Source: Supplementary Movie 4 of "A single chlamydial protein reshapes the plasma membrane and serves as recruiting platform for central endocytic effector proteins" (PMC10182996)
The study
The authors examine CPn0677, a protein the bacterium secretes into human cells early in infection, and test how it relates to host membranes, endocytic proteins and actin, using infected cells, purified proteins and synthetic vesicles.

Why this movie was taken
It is a cell-free test with no cells or bacteria. Giant unilamellar vesicles (GUVs) containing phosphatidylserine, labelled with Marina Blue, were incubated with 3 µM G-actin-Atto647 for 10 min. Then 3 µM rhodamine-labelled mini-WASP (the BR_CRIB and VCA domains of N-WASP joined by a linker), 100 nM unlabelled Arp2/3 complex, 3 µM FITC-labelled CPn0677 and 1x polymerization buffer (KCl, MgCl2, ATP) were added. Proteins were added outside the vesicles. Confocal images, one per minute for 10-15 min; this file has 11 frames, a single panel, with no printed clock or scale bar. Only magenta is shown; it is probably the actin (Atto647) channel, but no label confirms this.

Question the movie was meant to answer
When all these components and polymerization buffer are present, where is the labelled protein found relative to the vesicles and the surrounding solution, what form does it take, and does this change over time?

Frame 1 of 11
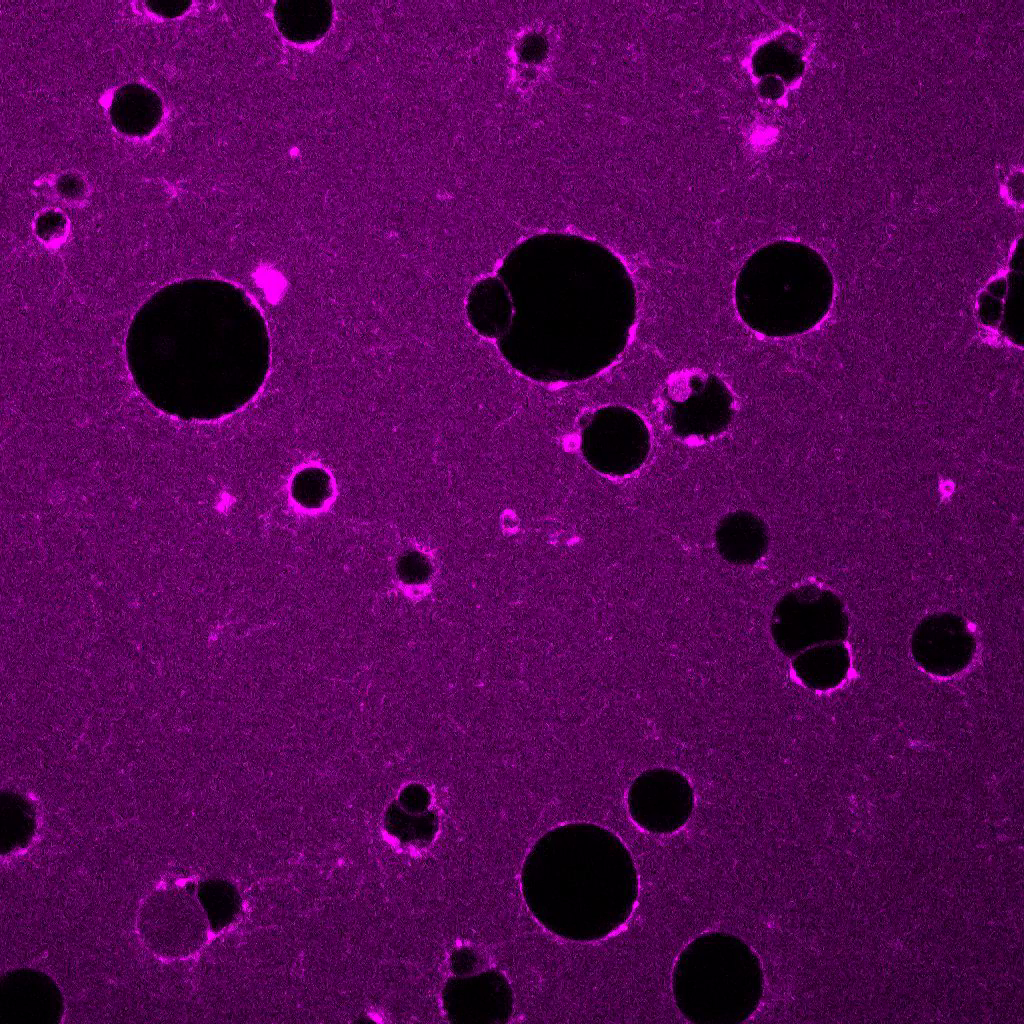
This is a rebuilt actin-nucleation system with no cell around it. The giant vesicles supply a phosphatidylserine membrane, and CPn0677 and mini-WASP are candidates for linking it to actin. In other work, the N-WASP VCA region brings actin monomers to Arp2/3, which starts branches on existing filaments, while the basic region binds acidic lipids. Salt, magnesium and ATP let G-actin polymerize. The test is whether assembly is directed to the membrane or occurs throughout the solution.

Assuming the signal is actin, assembly has already begun by this first frame, and the membrane is a favoured site. Most vesicles carry a thin, uneven rim with brighter patches, and short wisps extend outward from several. Some small vesicles have thicker, more complete coats with a fuzzy outer halo. The solution keeps a diffuse pool, probably largely monomers and unresolved short filaments, but also holds faint fibres, a star-like cluster and dense aggregates, so assembly is not confined to vesicles. Most lumens are dark, at about 5% of the outside signal, so intact bilayers exclude the protein; one compartment of a joined pair is about 85% as bright as the solution, so protein has entered it through a past or present leak. The patchiness suggests local nucleation or capture of filaments, which a single channel cannot separate, nor can it show where CPn0677 sits.

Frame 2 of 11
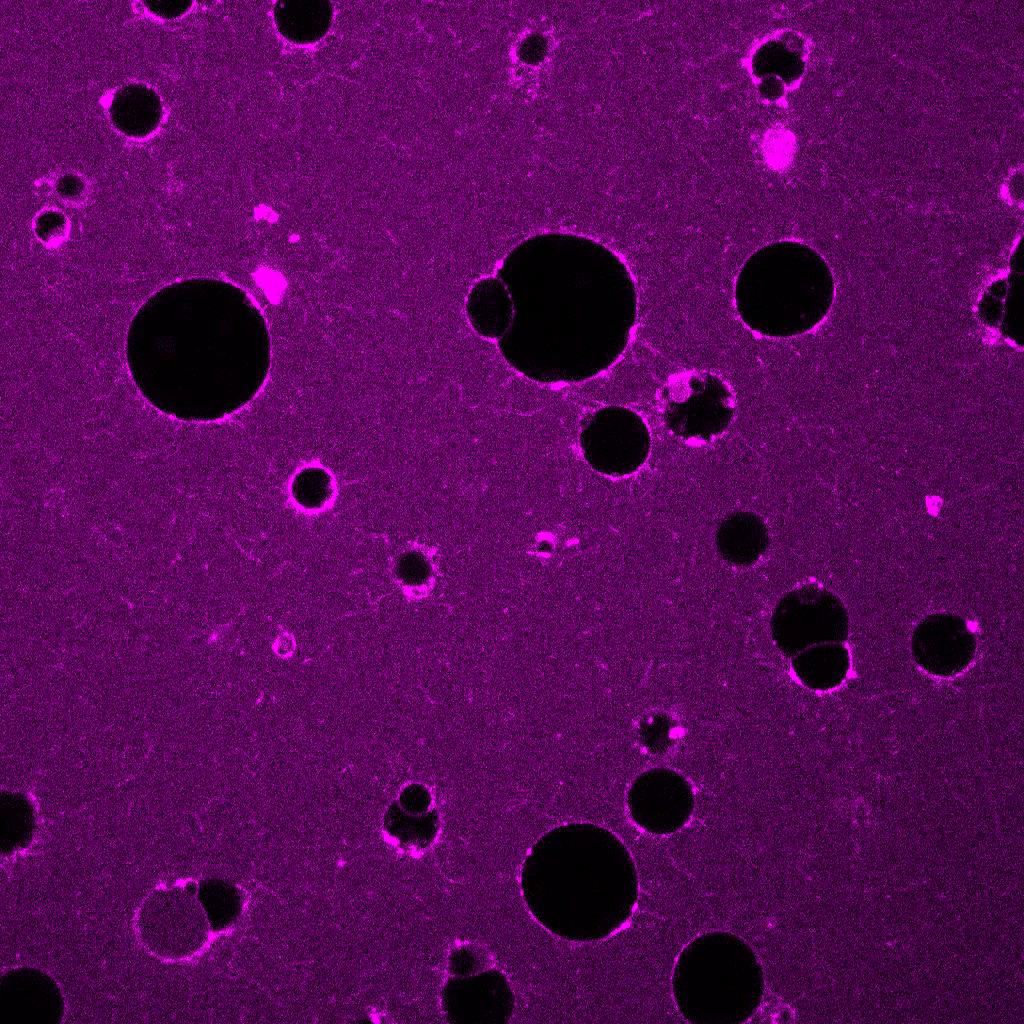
Filaments, if this is actin, are present around the vesicles and in the solution, but net growth over this minute is not established. Short curved fibres between the vesicles are easier to see; in other work, filaments elongate by adding monomers at their barbed ends, which would fit a slow gain. This frame has a grainier, sharper texture than the first, which may reveal more thin fibres, some may have drifted into the optical section, and the diffuse pool shows no clear loss. The straight fibre or thin bundle between the largest vesicle and its patchy neighbour was already there in the first frame, so it has lasted about a minute and is not a new link.

The membrane coats change little. The brightest patches on the large vesicles stay in the same places, so they are probably anchored rather than passing contacts, and the vesicles stay round, with no visible deformation by the attached protein. Most lumens remain dark, so their bilayers are still sealed. Small coated vesicles and aggregates come and go from the plane, including a patchy vesicle that has newly appeared; this is probably drift, not new assembly.

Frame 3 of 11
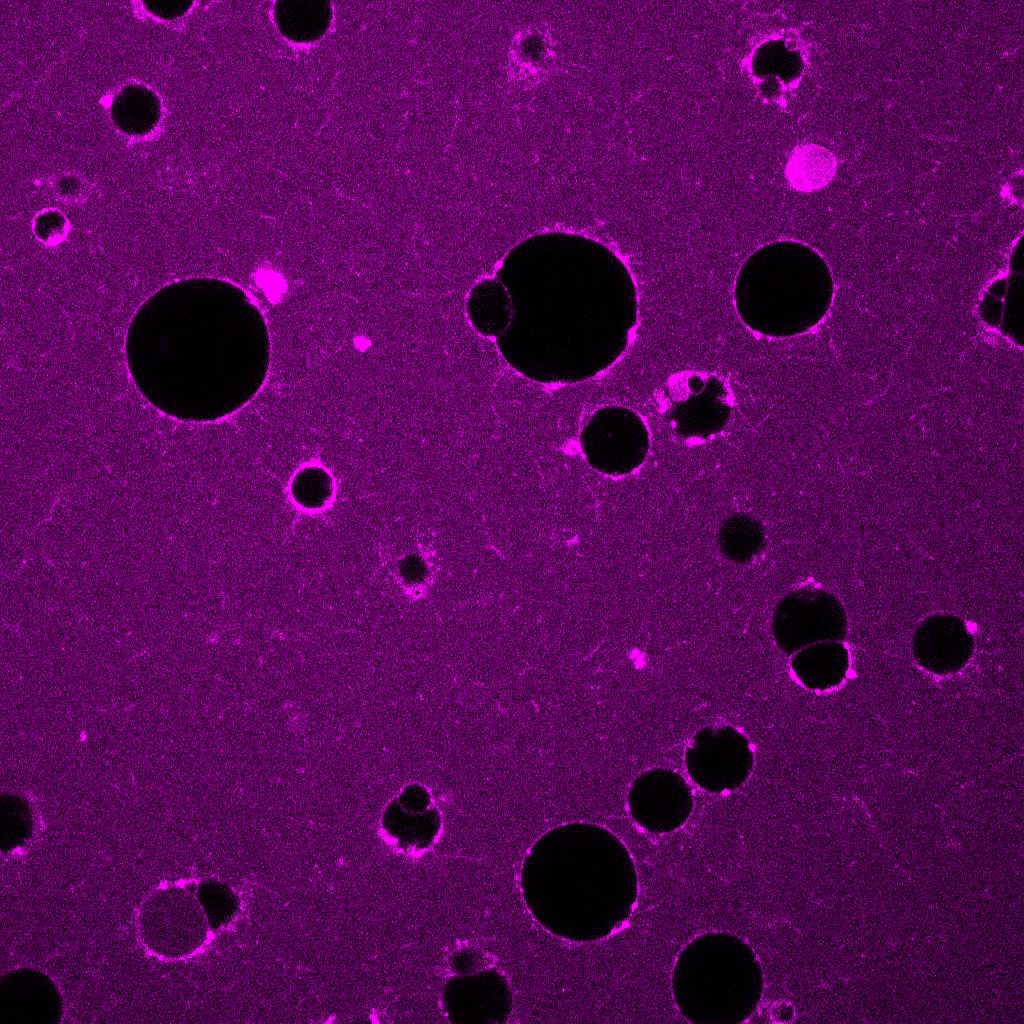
Actin, if that is the label, shows no general advance at the membranes or in the solution. Only the upper side of the largest vesicle carries a clearer fringe of short, outward-pointing wisps, consistent with filaments growing from, or being captured by, its coat; most other coats have not thickened. Its dense patches persist in place, which supports anchorage, and it remains round, so any force from the coat is too weak or too balanced to deform it visibly.

The long fibre noted earlier between this vesicle and its patchy neighbour is no longer seen, so it was not a lasting link in this plane; it probably drifted away. Short fibres persist elsewhere and the diffuse pool is not obviously depleted.

The dense clump on the neighbouring medium-sized vesicle, which was there in the first frame and only partly in view in the second, is prominent again. It therefore looks like a body already stuck to this membrane, not a new arrival. The round, evenly filled body could be a protein-filled vesicle or a grazing section through a coated one. Several small vesicles dim as they leave focus, so their fading is not coat loss.

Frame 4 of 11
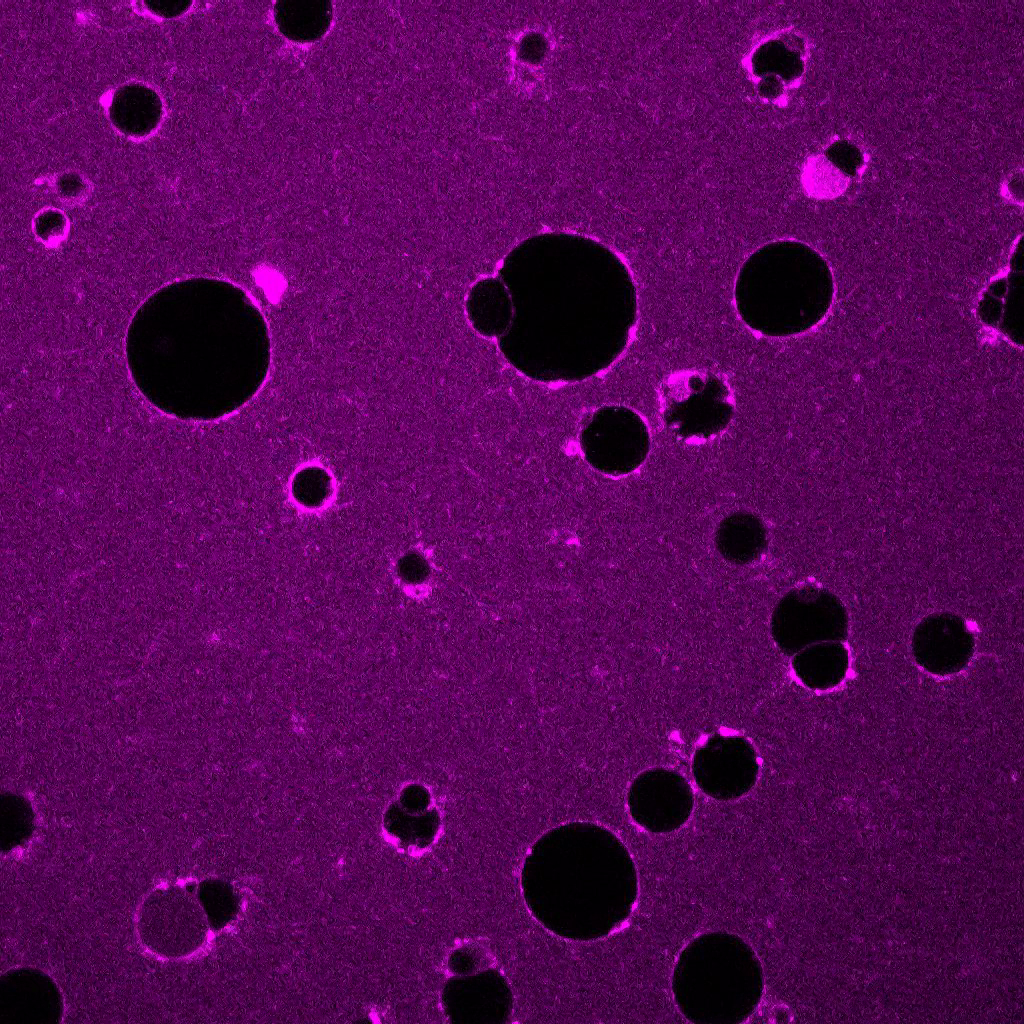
The membrane-bound actin (if that is the label) is not building up. The largest vesicle keeps its anchored patches and a thin rim, but the outward wisps on its upper side are shorter and sparser, with about half of last frame's excess signal there. Those filaments probably fluctuate, detach or move through the optical section.

The clump on the medium-sized vesicle is still attached, which favours real adhesion over a chance contact, though it has not spread along the membrane. Some free aggregates elsewhere have left the plane. Fibres in solution are fainter without obvious loss of the diffuse pool; drift, and the smoother texture of this frame, are likelier reasons than disassembly.

The evenly filled body now adjoins a dark-lumened vesicle with patches on its rim. It stays uniformly bright as its neighbour comes into view, making a grazing section less likely. It is probably a protein-filled compartment or a dense protein mass stuck to a sealed vesicle.

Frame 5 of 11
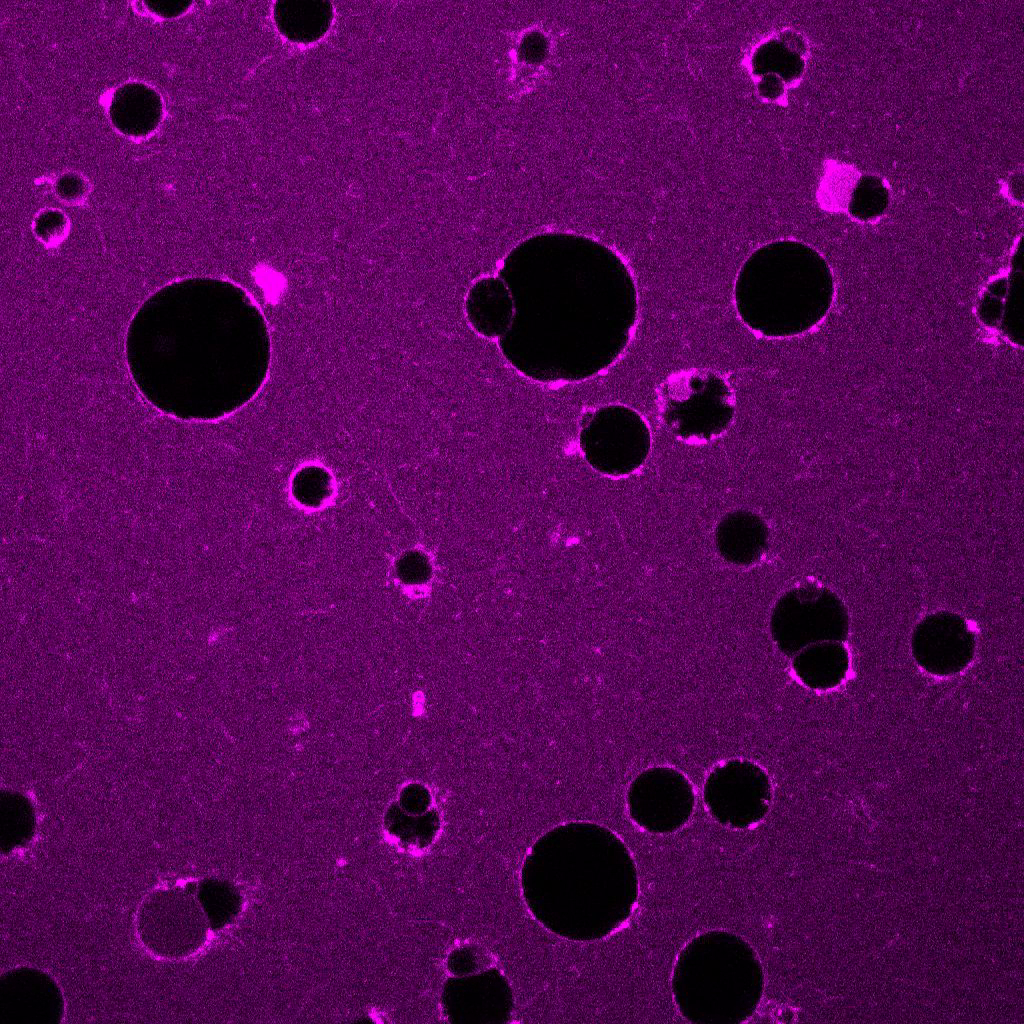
Filaments, if this is actin, show no clear net gain in the solution, and the bright parts of the membrane coats hold steady. Long, thin, gently curved fibres lie between vesicles, one near the small coated vesicles at the centre, with more short ones elsewhere, but fibres are no more plentiful than they were two or three minutes earlier. The diffuse pool is still not visibly depleted.

The filled compartment of the joined pair does change: it has dimmed from about 85% to just under 80% of the solution around it, while keeping its width. Its protein is therefore not exchanging freely with the surroundings. The pore has probably resealed, leaving a trapped pool that bleaches or binds to the membrane.

The dense body and its dark-lumened partner have shifted and turned as a unit, so they are physically stuck together. The body now has an angular, ragged outline, which favours a cohesive protein mass, perhaps a filament gel, over the protein-filled vesicle I also considered, although a different section could contribute.

The largest vesicle and its neighbours keep their patches, round shape and dark lumens. One lower vesicle has moved and its rim patches are rearranged, probably by rotation or a change of section.

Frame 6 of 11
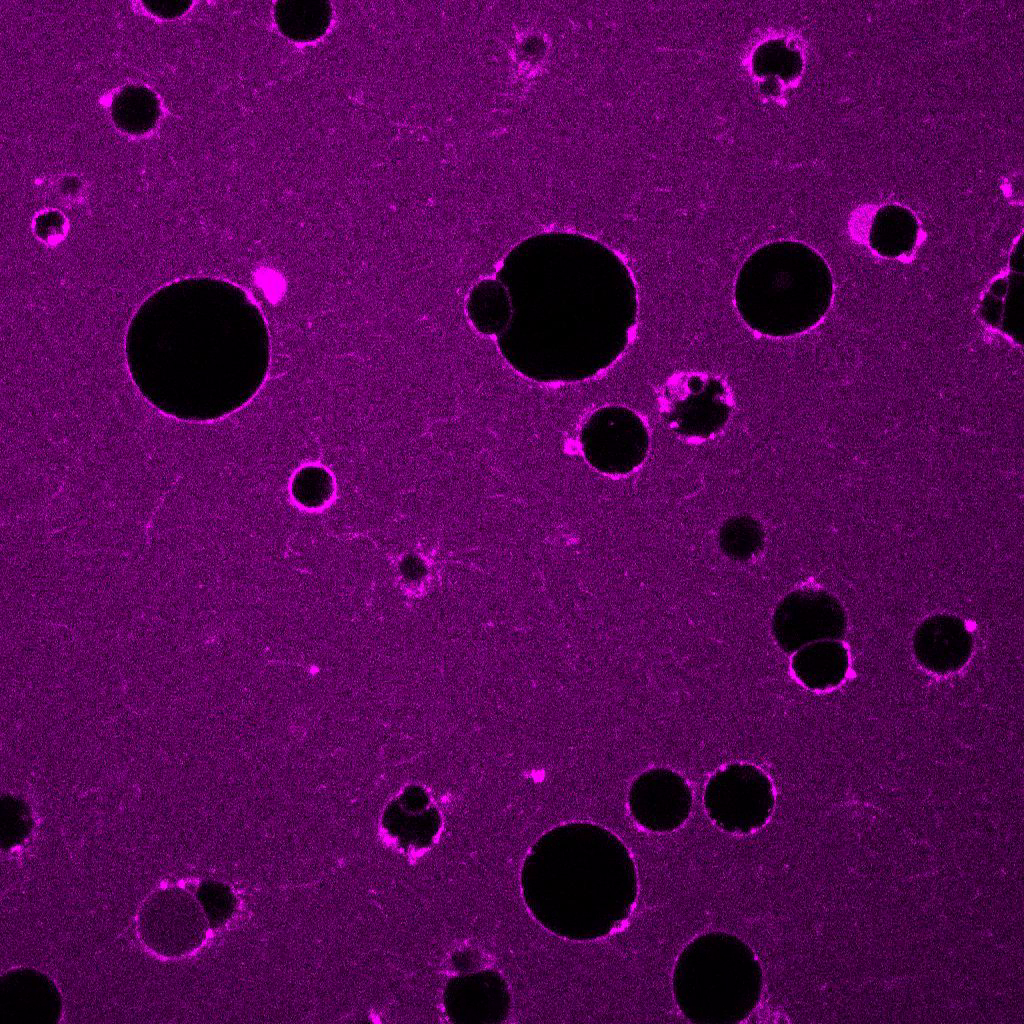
Filaments, if this is actin, now appear joined to some vesicle coats as well as lying free in solution. The small coated vesicle at the centre carries a spray of thin fibres radiating from its rim, and a longer one runs off to one side. A similar long, faint fibre leads away from the joined pair. This fits filaments growing from, or caught by, membrane-bound protein. However, the central vesicle's lumen has become smaller and hazier, so the section is now nearer its pole, which may simply reveal fibres that were already there.

A nearby small vesicle with a thick, complete coat shows the opposite change. The fuzzy halo outside its bright rim has lost about 40% of its signal in this minute, although its lumen is just as wide, so a shift in height explains this poorly. Its outermost filaments have probably detached, shortened or collapsed onto the rim.

The large vesicles keep their patches, round outlines and dark lumens, and the diffuse pool is not visibly depleted, so there is no sign of a burst of assembly.

The dense body and its sealed partner have moved again together, confirming adhesion. The body now looks like a smooth, rounded cap, so its earlier angular outline was weak evidence for a filament gel, and a protein-filled vesicle remains possible.

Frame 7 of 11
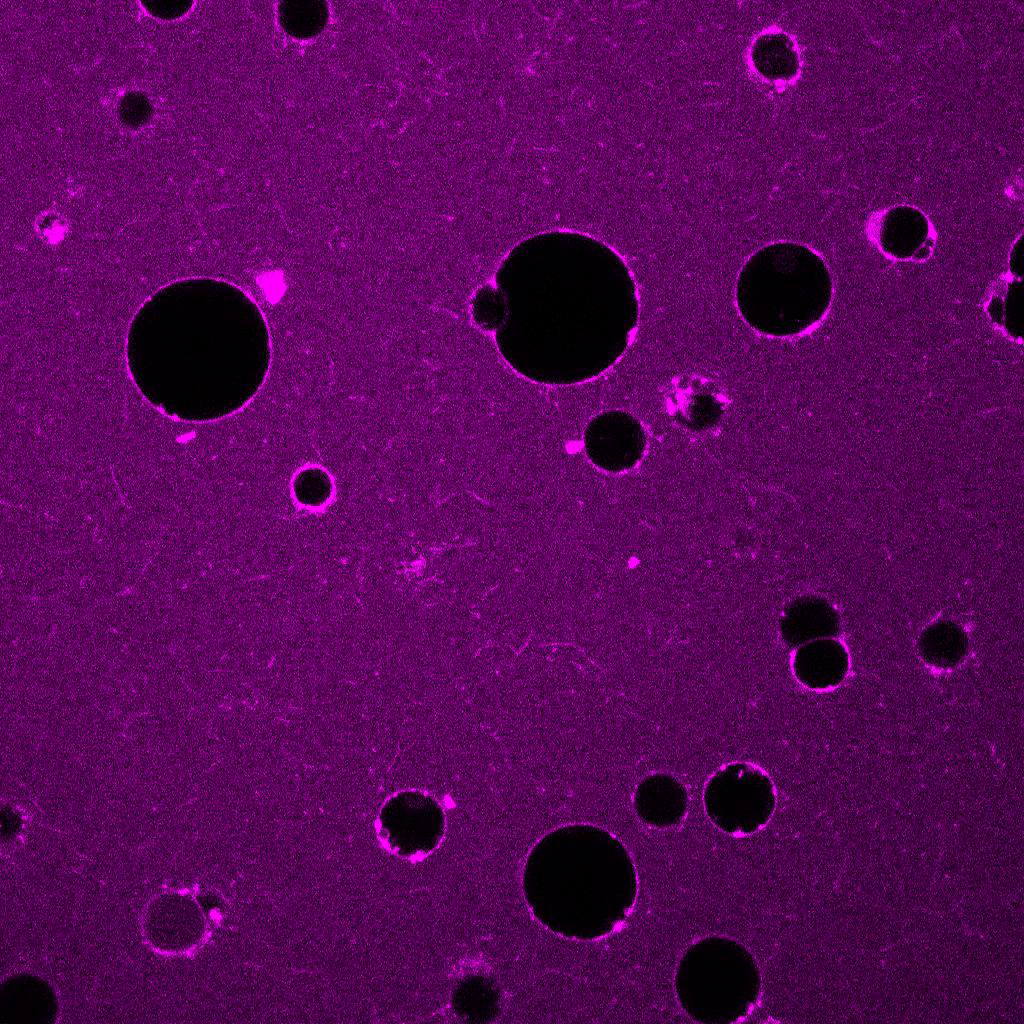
Filaments, assuming this is actin, are more widely visible in the solution, with many short curved fibres and a few longer, bent ones between vesicles. Continued elongation would explain this, but the optical section has shifted too: many small vesicles now show narrower lumens, and one has almost left the plane. Part of the gain may therefore come from sampling a different layer, and the diffuse pool still shows no clear loss.

The shift is informative at the small central vesicle. Its lumen is gone, leaving a bright knot with an irregular spray of fibres, so its coat probably includes a filament mesh over the pole. The star-like cluster I assigned to the solution in the first note could have been a similar coated cap.

The large vesicles stay round and sealed. The largest keeps its strong side patch, though its rim is smoother elsewhere. The medium-sized vesicle still has its dense clump beside it, which supports lasting adhesion. The filled body beside the travelling sealed vesicle has thinned to a narrower cap while that vesicle's lumen keeps its size, and tiny dark lumens show on the opposite side. The pair is therefore probably turning or settling, and is a cluster of several compartments, not one vesicle with a solid mass.

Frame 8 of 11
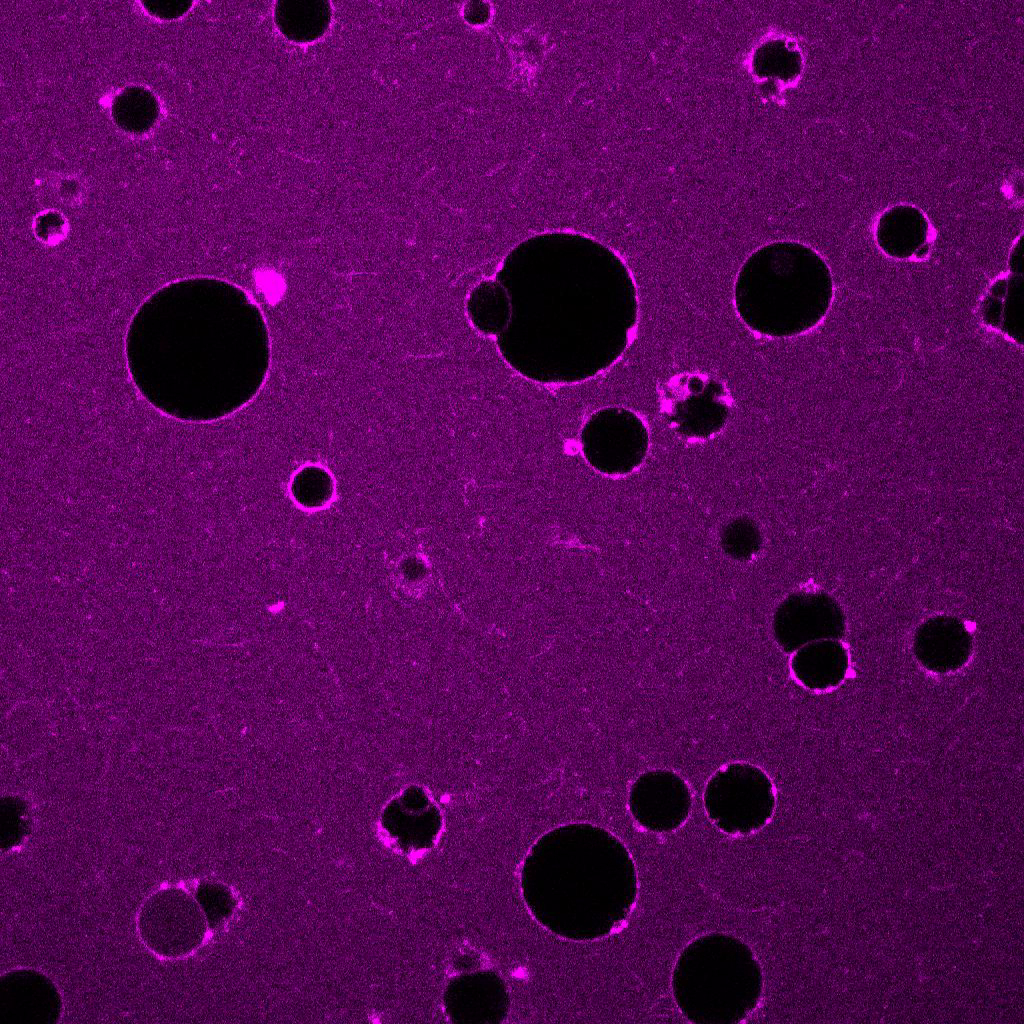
Actin, if that is the label, shows no clear net assembly over this interval. Many small vesicles show wider, darker lumens again, so the section has moved back toward their equators, and fibres between vesicles are sparser and fainter. Last note's increase in fibres was therefore probably mostly a matter of which layer was sampled. The small central vesicle has regained a lumen within its filament spray, supporting a mesh over its pole and continuous with its sides. The wisps outside the largest vesicle's coat are now less than half as strong as at the start, so the coats are losing their fringe while keeping their rims.

The protein is also organized where vesicles meet. Beside the medium-sized vesicle, a heavily coated one holds tiny dark lumens within its dense material, one of them there since the first frame, so part of this "coat" is probably a cluster of small vesicles glued together by protein. The clump on the medium-sized vesicle shows a faint hollow, so it may be a small coated vesicle too. The filled body beside the once-travelling vesicle is down to a thin crescent and the pair has stopped moving, so the body has probably rotated or settled out of the plane. The largest vesicle keeps its side patch, round shape and dark lumen.

